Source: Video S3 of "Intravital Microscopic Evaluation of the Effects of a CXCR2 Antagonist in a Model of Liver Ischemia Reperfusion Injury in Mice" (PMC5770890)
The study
The authors clamp the blood supply to about 70% of the liver in mice for 60 min, release it, and use confocal intravital microscopy to follow neutrophils at different times of reperfusion, with or without the CXCR1/2 antagonist reparixin.

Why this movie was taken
It belongs to a set comparing sham-operated mice with mice at 6, 12 and 24 h of reperfusion; this one should be 12 h, with no reparixin mentioned. The liver of an anaesthetised Lysm-eGFP male mouse is exposed and filmed with a 10× objective. Green is eGFP, mainly in neutrophils; settings were chosen to exclude dimmer mononuclear cells. Orange/red is Sytox Orange, injected intravenously to label extracellular DNA as an indicator of dead cells. Single field, 1 frame/min for 30 min. The caption mentions a 100 µm scale bar, but none is visible in the supplied frames.

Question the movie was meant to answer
How are neutrophils and extracellular DNA distributed in the liver at this time of reperfusion, and how do the neutrophils behave over 30 min?

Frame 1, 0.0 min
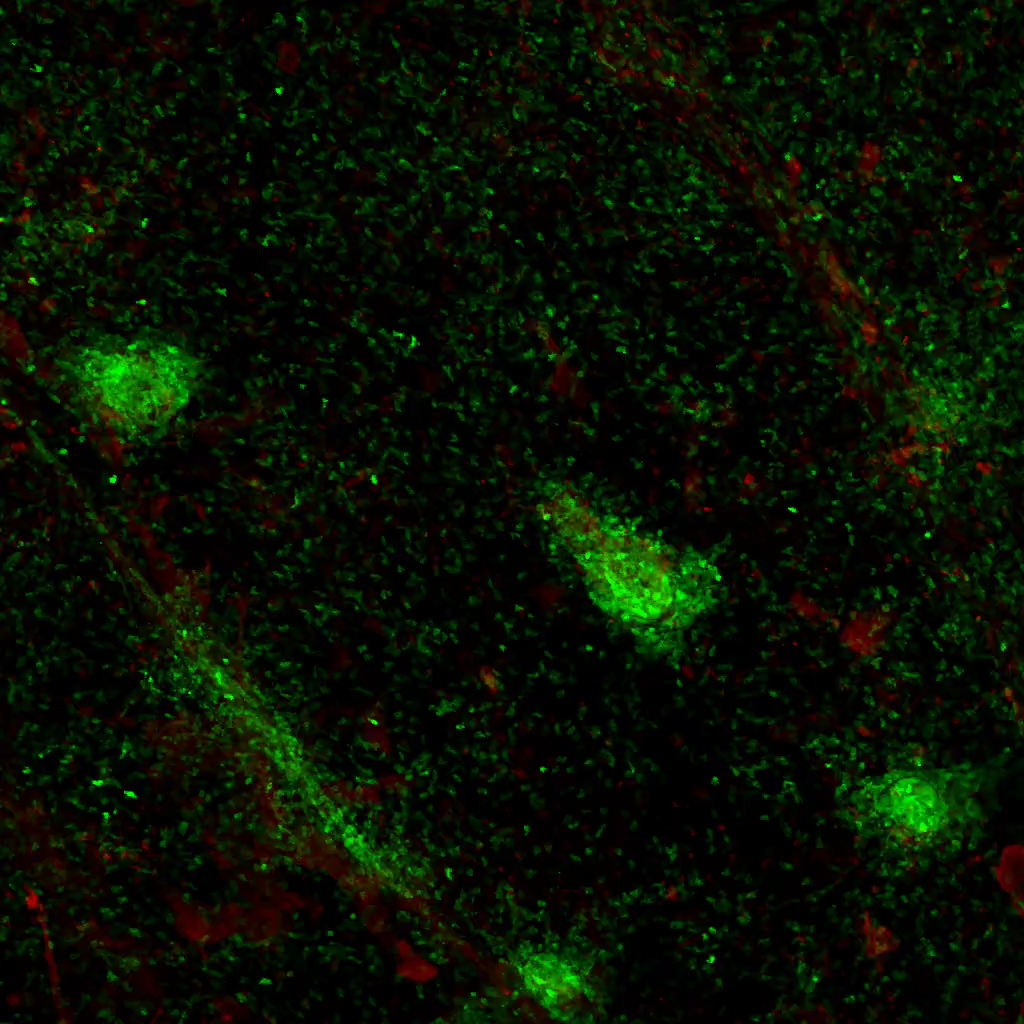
This is the surface of a living mouse liver, where plates of hepatocytes, unlabelled and dark here, are threaded by sinusoids carrying blood from portal vessels to central venules. Few neutrophils normally linger in these capillaries. Clamping starves hepatocytes of oxygen, and reperfusion adds oxidative stress; dying cells release DNA and other danger signals, while chemokines acting through CXCR2 help recruit neutrophils, which can clear debris but also worsen injury. The movie, probably at 12 h of reperfusion without the antagonist, asks where neutrophils gather relative to dead cells and whether they keep moving.

The liver is already heavily inflamed. eGFP-bright neutrophils are scattered through the whole parenchyma, many short and elongated as if moulded to sinusoids, and hundreds more appear packed into several compact foci and a long band that probably follows a large vessel. Curved rows of cells within two foci suggest neutrophils lining a venule wall, though swarms around a small injury could look similar. Sytox marks exposed DNA in scattered patches, alongside the band and along a second vessel-like track, so cell death is patchy. The densest neutrophil foci only partly coincide with it, and several Sytox patches have few neutrophils on them, so DNA alone does not predict where they gather. One frame cannot show whether these cells are arriving, crawling or arrested.

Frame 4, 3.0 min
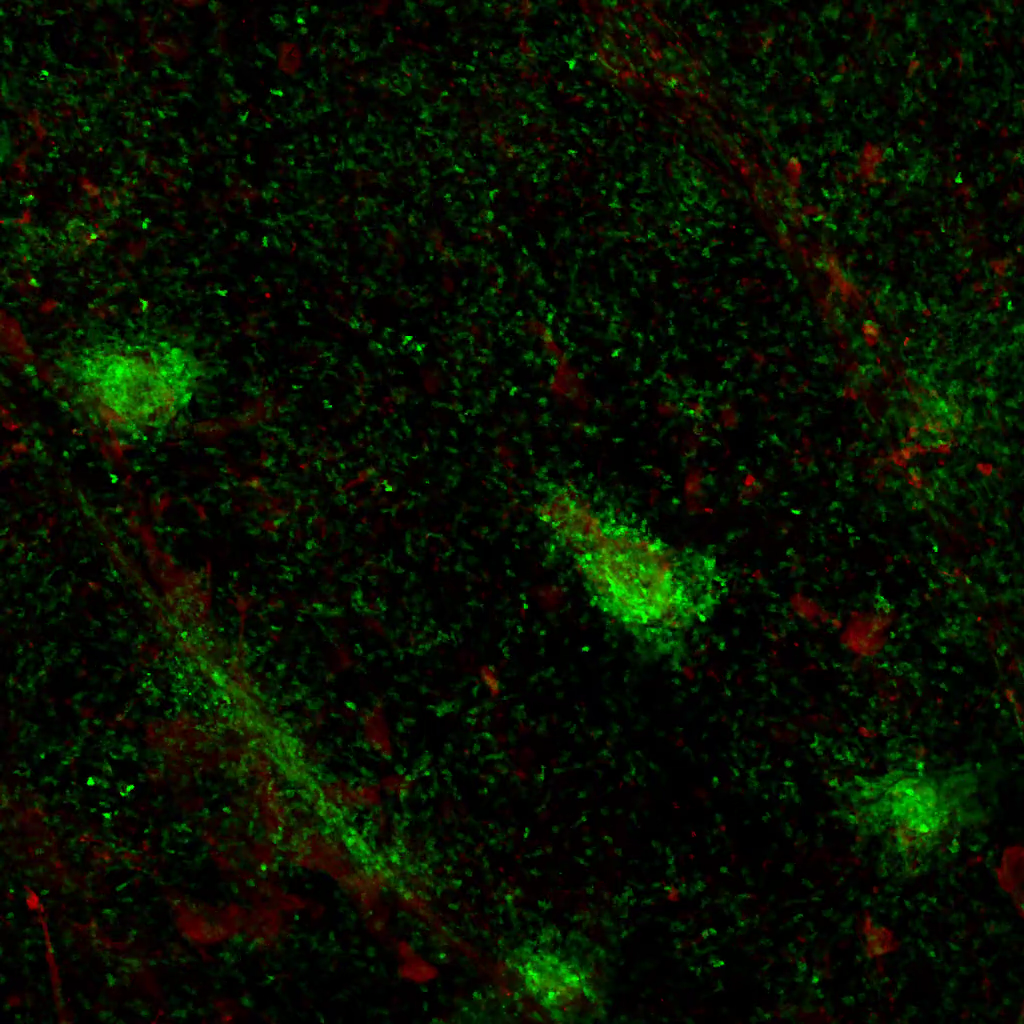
The neutrophil foci are holding their positions while individual cells probably rearrange inside them. Over three minutes each cluster and the vessel-associated band keep roughly the same footprint, but their fine cellular pattern changes from minute to minute, as expected if neutrophils crawl locally while adhesion or local chemoattractants keep the group together. No cluster visibly grows, and no stream of cells converges on one, so this looks more like established accumulation than fresh swarming. In the parenchyma, several very bright neutrophils stay almost in place, probably arrested in sinusoids. On the second vessel-like track, by contrast, one neutrophil crawls about two cell lengths and by 3 min lies over the edge of a compact Sytox-positive body.

The curved rows in the focus nearest the large Sytox patch are fainter by 3 min, which weakens the venule-lining reading, although a slight depth shift could also hide them. Sytox patches keep their outlines but several brighten by roughly 15–30%. That could be more dye reaching exposed DNA or the same small depth shift; no new large area of cell death appears, and the DNA is not visibly cleared.

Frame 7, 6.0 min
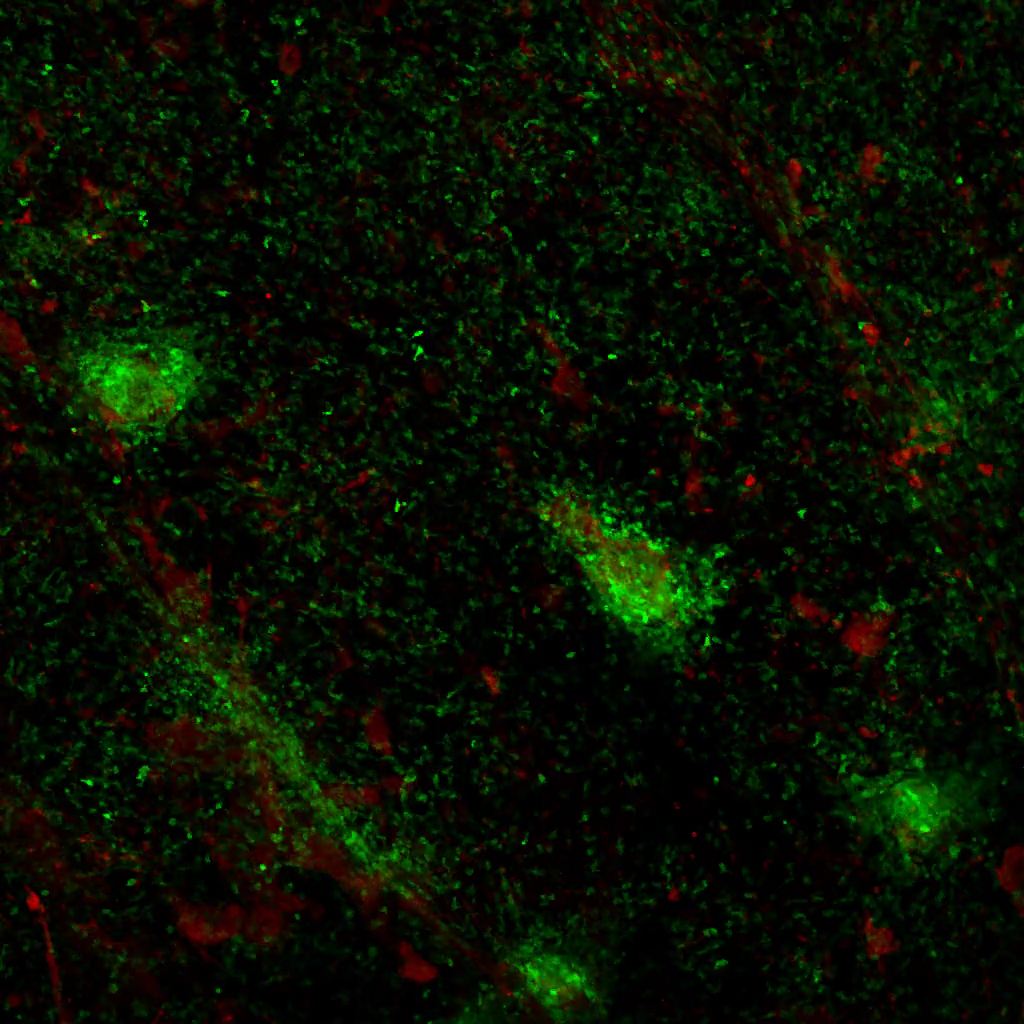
Neutrophils in the parenchyma now show at least two behaviours: steady crawling and near-arrest. At the loose edge of the elongated central focus, one bright cell separates from its neighbours at 4 min and heads outward at about a cell length per minute, while the Sytox patches stay still. Near another side of the focus, a second bright cell also crawls away, at a little over half a cell length per minute. Such regular steps fit crawling, probably along sinusoids, rather than carriage in blood. A third bright cell, beyond the focus toward the second vessel-like track, moves only about half a cell length but keeps changing shape, so it is held yet still active.

The central focus keeps its Sytox-positive core with dense neutrophils around and over it. Adhesion or local cues from the damaged core probably retain most of them, but the departing cell shows that this hold is not absolute. The large Sytox patch nearby has only a few neutrophils at its margin and gathers no swarm, so exposed DNA alone still does not explain recruitment. On the second vessel-like track, the neutrophil that lay over a compact Sytox-positive body crosses it and by 6 min rests against its far side, with no visible change in the DNA signal.

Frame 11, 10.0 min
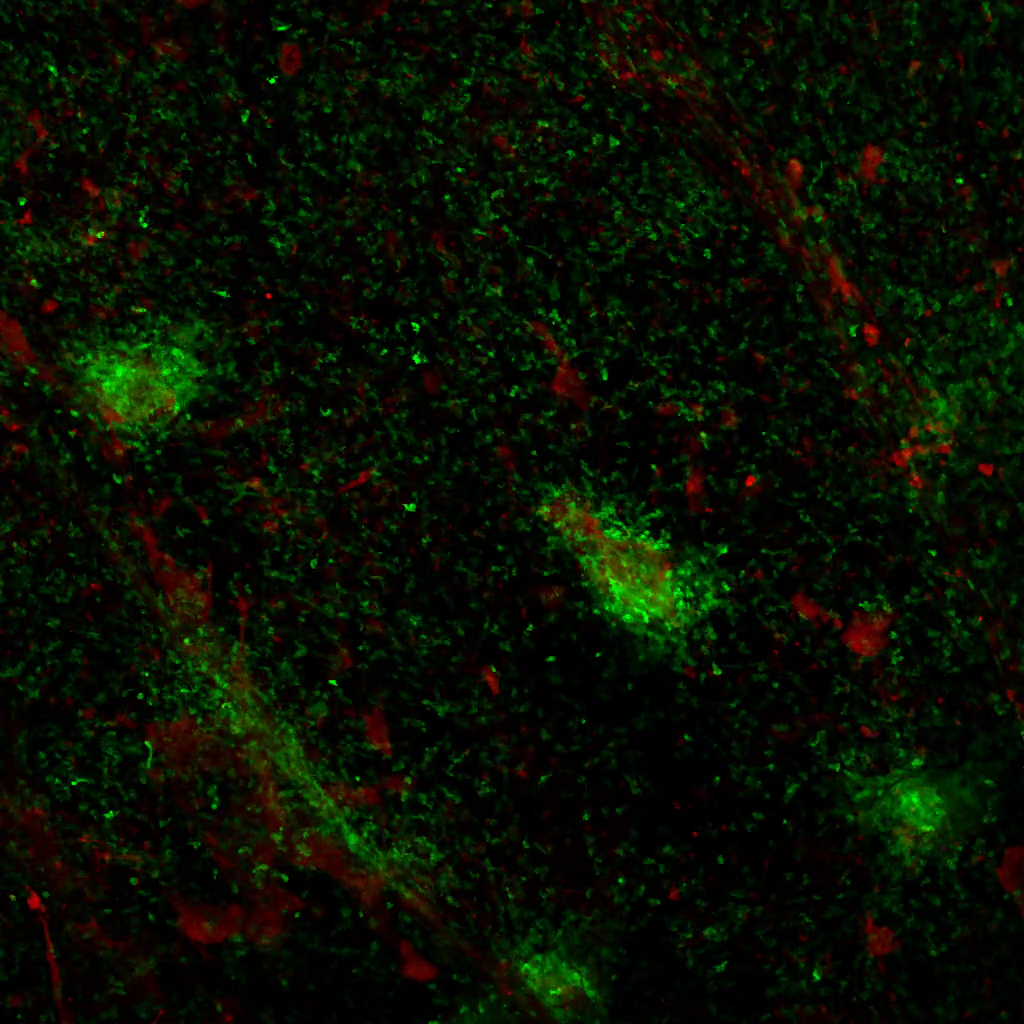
One neutrophil is leaving the central focus for good, at least on this timescale. The bright cell that separated at 4 min keeps crawling outward every minute, at roughly three-quarters of a cell length per minute, and by 10 min is about five cell lengths beyond the loose edge. Exit from an inflamed focus is therefore possible while the group persists, so its stability need not mean that every cell is trapped. In contrast, the shape-changing cell beyond the focus is still almost where it was, elongating at 8 min and shortening again, so it remains held in its vessel.

On the second vessel-like track, a neutrophil stays against a compact Sytox-positive body, stretching away from it at 8 min and then shortening again. This looks like prolonged contact with a dead cell or its debris, perhaps probing, but no uptake is visible.

The core of the central focus shows relatively more Sytox and less eGFP. Two smaller foci have also lost about 30% of their eGFP since the start, while Sytox patches elsewhere brighten. Such opposite changes at fixed sites fit a slow depth drift better than death or mass exit of neutrophils. The large Sytox patch still draws no swarm.

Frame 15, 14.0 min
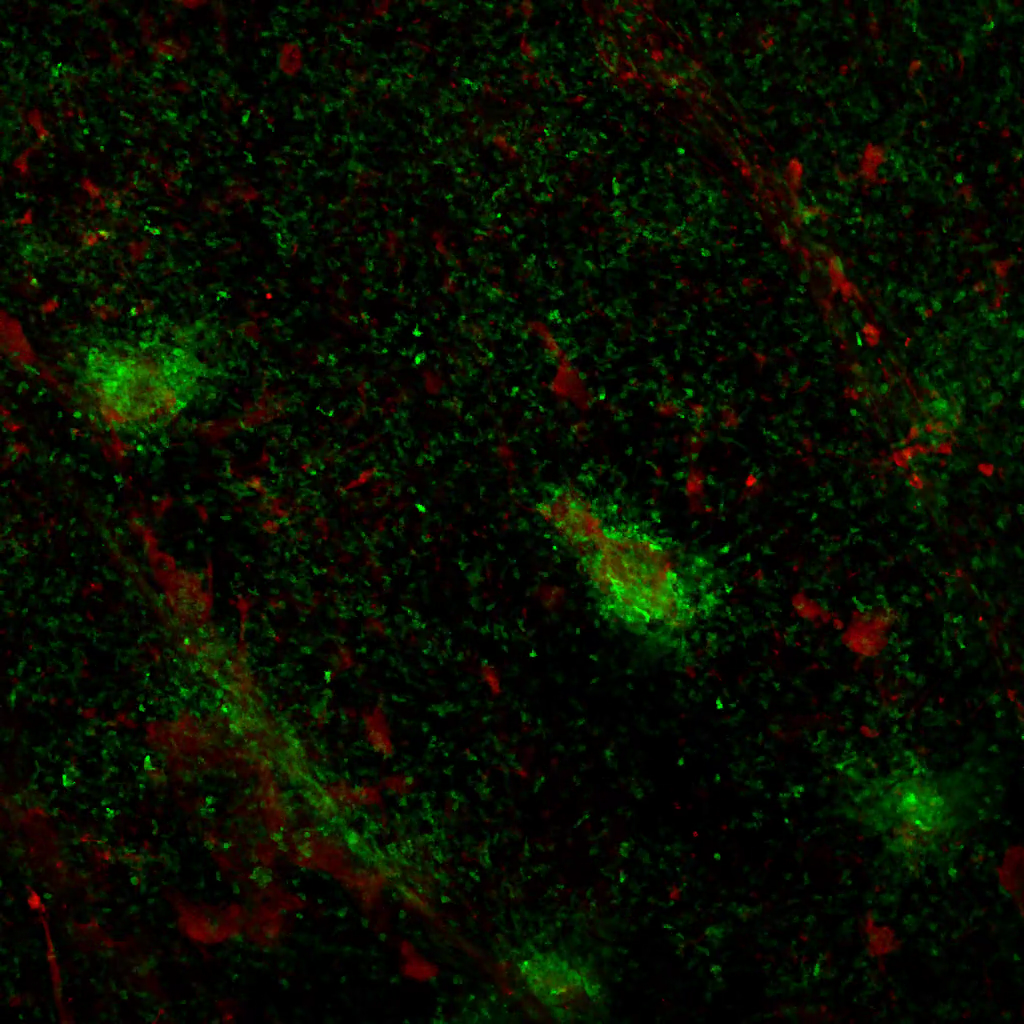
Neutrophils near the central focus are crawling in several directions, and the clearest one is moving away from it. The cell that left the focus advances nearly a cell length per minute from 10 to 14 min and is now about eight cell lengths from the edge, in tissue that holds few other neutrophils. A second bright cell farther out in the same tissue also moves away, at about 0.6 cell lengths per minute. Between the focus and the second vessel-like track, another goes broadly toward the focus at half a cell length per minute. Steady steps in different directions fit migration along sinusoids, with vessel layout or competing cues setting the route, better than one strong attractant spreading from the core.

Arrest is reversible too: the shape-changing cell beyond the focus shifts about a cell length by 12 min, slightly farther from the focus, then stops again.

On the second vessel-like track, eGFP appears beside a Sytox-positive patch at about 12 min and persists, probably a neutrophil settling against dead material. All foci continue to dim without spreading or contracting sharply, which fits further depth drift and gives no sign of net accumulation.

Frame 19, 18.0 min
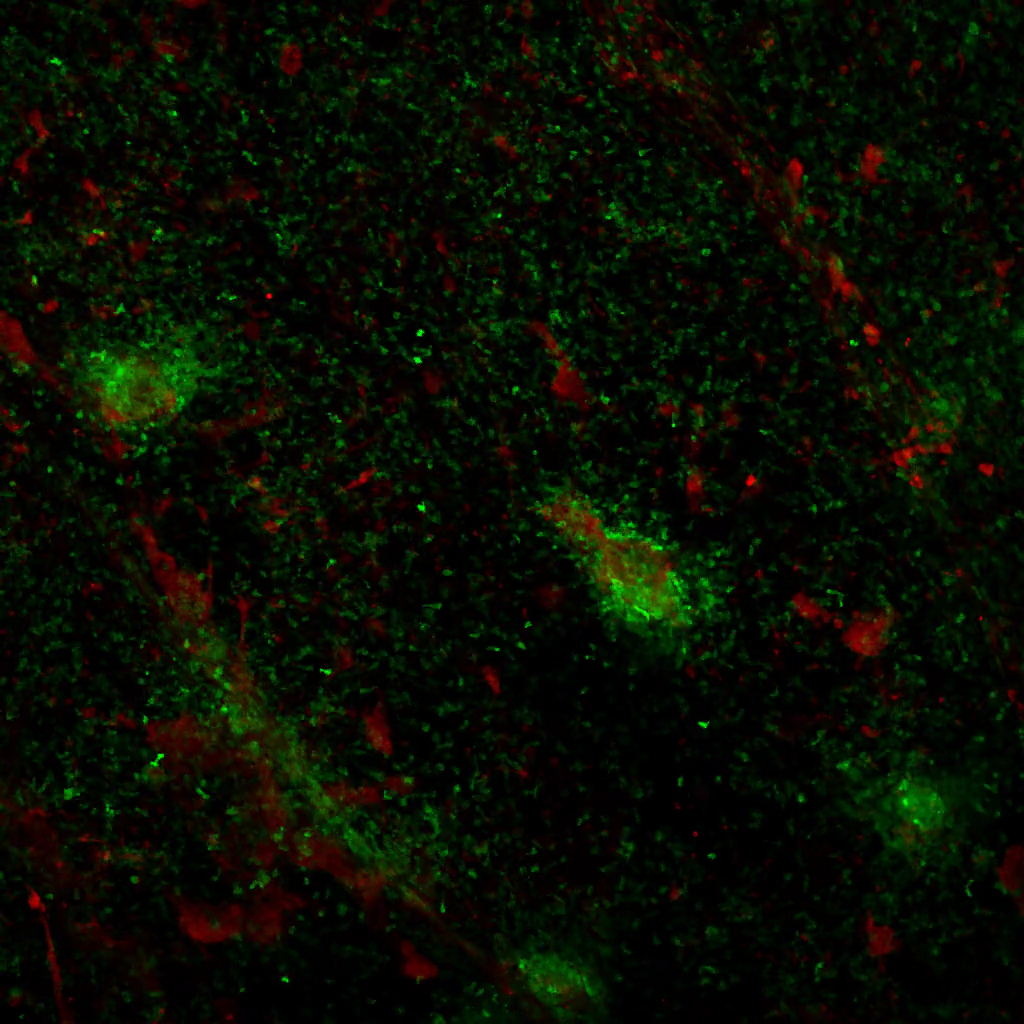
Crawling and arrest continue side by side, and crawling is not always directed at the nearest focus or the nearest exposed DNA. In the neutrophil-poor tissue, the cell that left the central focus advances in small steps every minute, covering two to three cell lengths in four minutes. Its course has bent, so it now passes along the focus instead of straight away from it. A turn without a stop fits a crawler following the sinusoid network; any attractant from the damaged core may be short-ranged, but one cell cannot decide.

A neutrophil that had stayed at the margin of the large Sytox patch stretches out and then crawls off, moving about three cell lengths toward a smaller Sytox patch beside it. Exposed DNA at the first patch therefore did not hold it. No swarm gathers at either patch. The shape-changing cell beyond the central focus is nearly stationary again, which supports stop-and-go movement.

The central focus keeps its position, with dense neutrophils around and over the Sytox-positive core. Cells along its loose edge rearrange without a visible influx.

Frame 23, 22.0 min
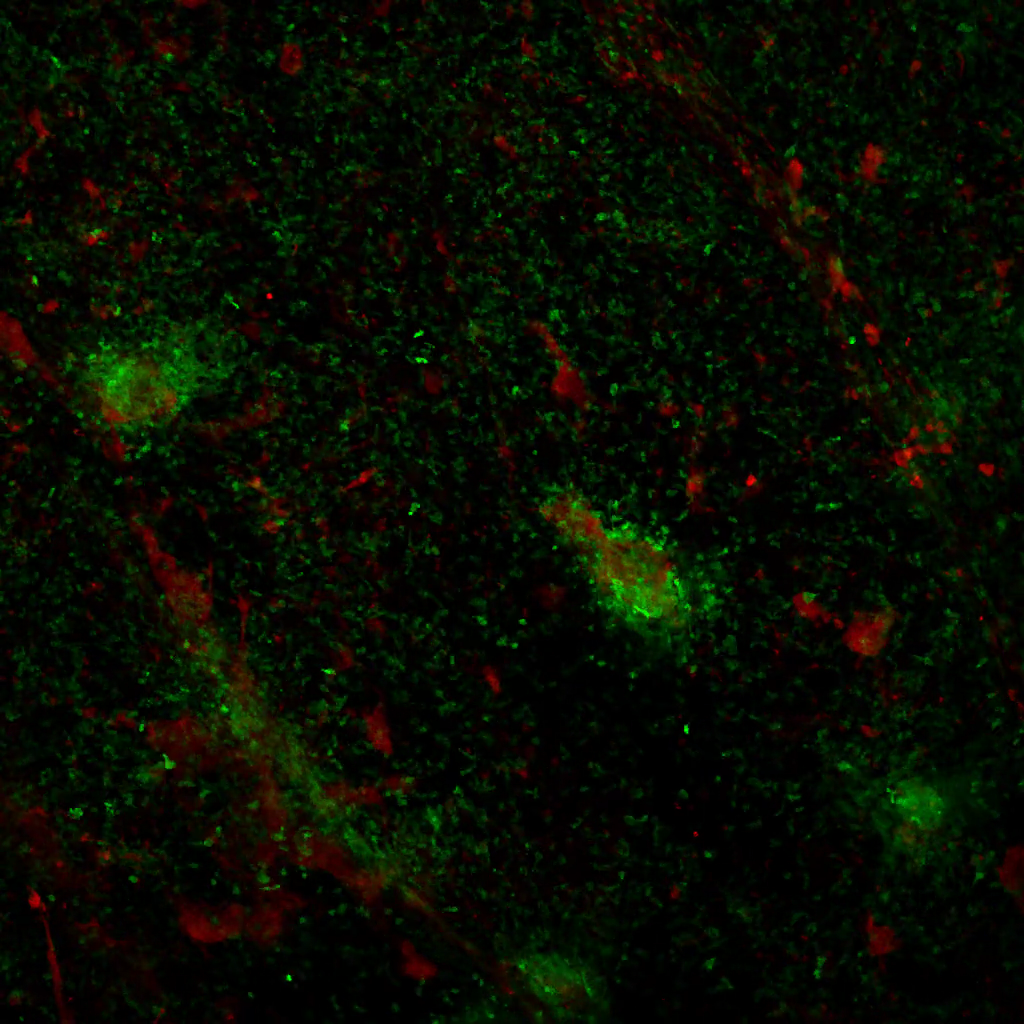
Neutrophils can travel between separate patches of exposed DNA without setting off a swarm. The cell that left the margin of the large Sytox patch stretches to about two cell lengths, keeps crawling and overlaps the edge of the smaller patch at 21–22 min, while both patches keep their shapes. It probably crawled onto dead material, though lying above or below it would look the same. No uptake is visible and no other cells follow, so any recruiting signal from this contact is weak or has not yet acted. At the loose edge of the central focus, another neutrophil moves about a cell length onto a small Sytox spot.

The crawler in the neutrophil-poor tissue has slowed: it covers about two cell lengths in four minutes, and by 22 min is short and oriented across its earlier path. It may be pausing or turning at a sinusoid junction. Beyond the focus, a second neutrophil has come alongside the stop-and-go cell, and the two can no longer be told apart.

The foci stay in place but have faded steadily: the central one has lost about a third of its starting eGFP and the two smaller ones about half. Because several Sytox patches have brightened meanwhile, depth drift remains likelier than departure of so many cells.

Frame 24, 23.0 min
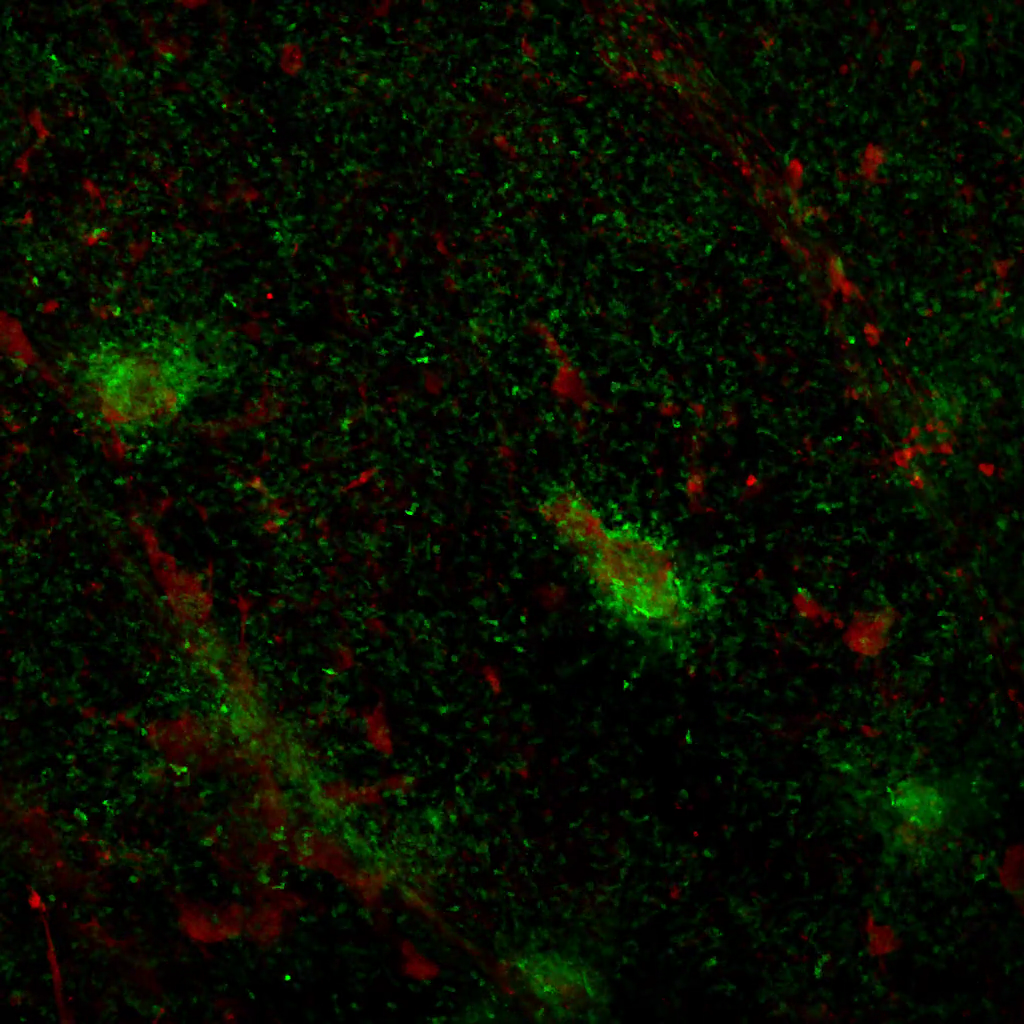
The neutrophil's contact with exposed DNA at the smaller patch is a passing one. Its eGFP shifts about a cell length in one minute, across the patch to the far edge, where it still partly overlaps at 23 min while the patch keeps its shape. A cell that crossed dead material this quickly had little time to clear it, and nothing indicates uptake or recruitment.

In the neutrophil-poor tissue, the crawler lengthens again and advances about a cell length, now in the direction it turned to a minute earlier and farther from the central focus. That fits a turn rather than lasting arrest. Just outside the focus a second neutrophil becomes bright; a minute earlier a dimmer cell lay about a cell length nearer the focus edge. It probably crawled outward, but it may also have risen into focus, since eGFP strengthens slightly across the whole field in this minute. The stop-and-go cell and the neighbour beside it stay put, and the foci hold their positions, so individual movement still produces no visible net accumulation.

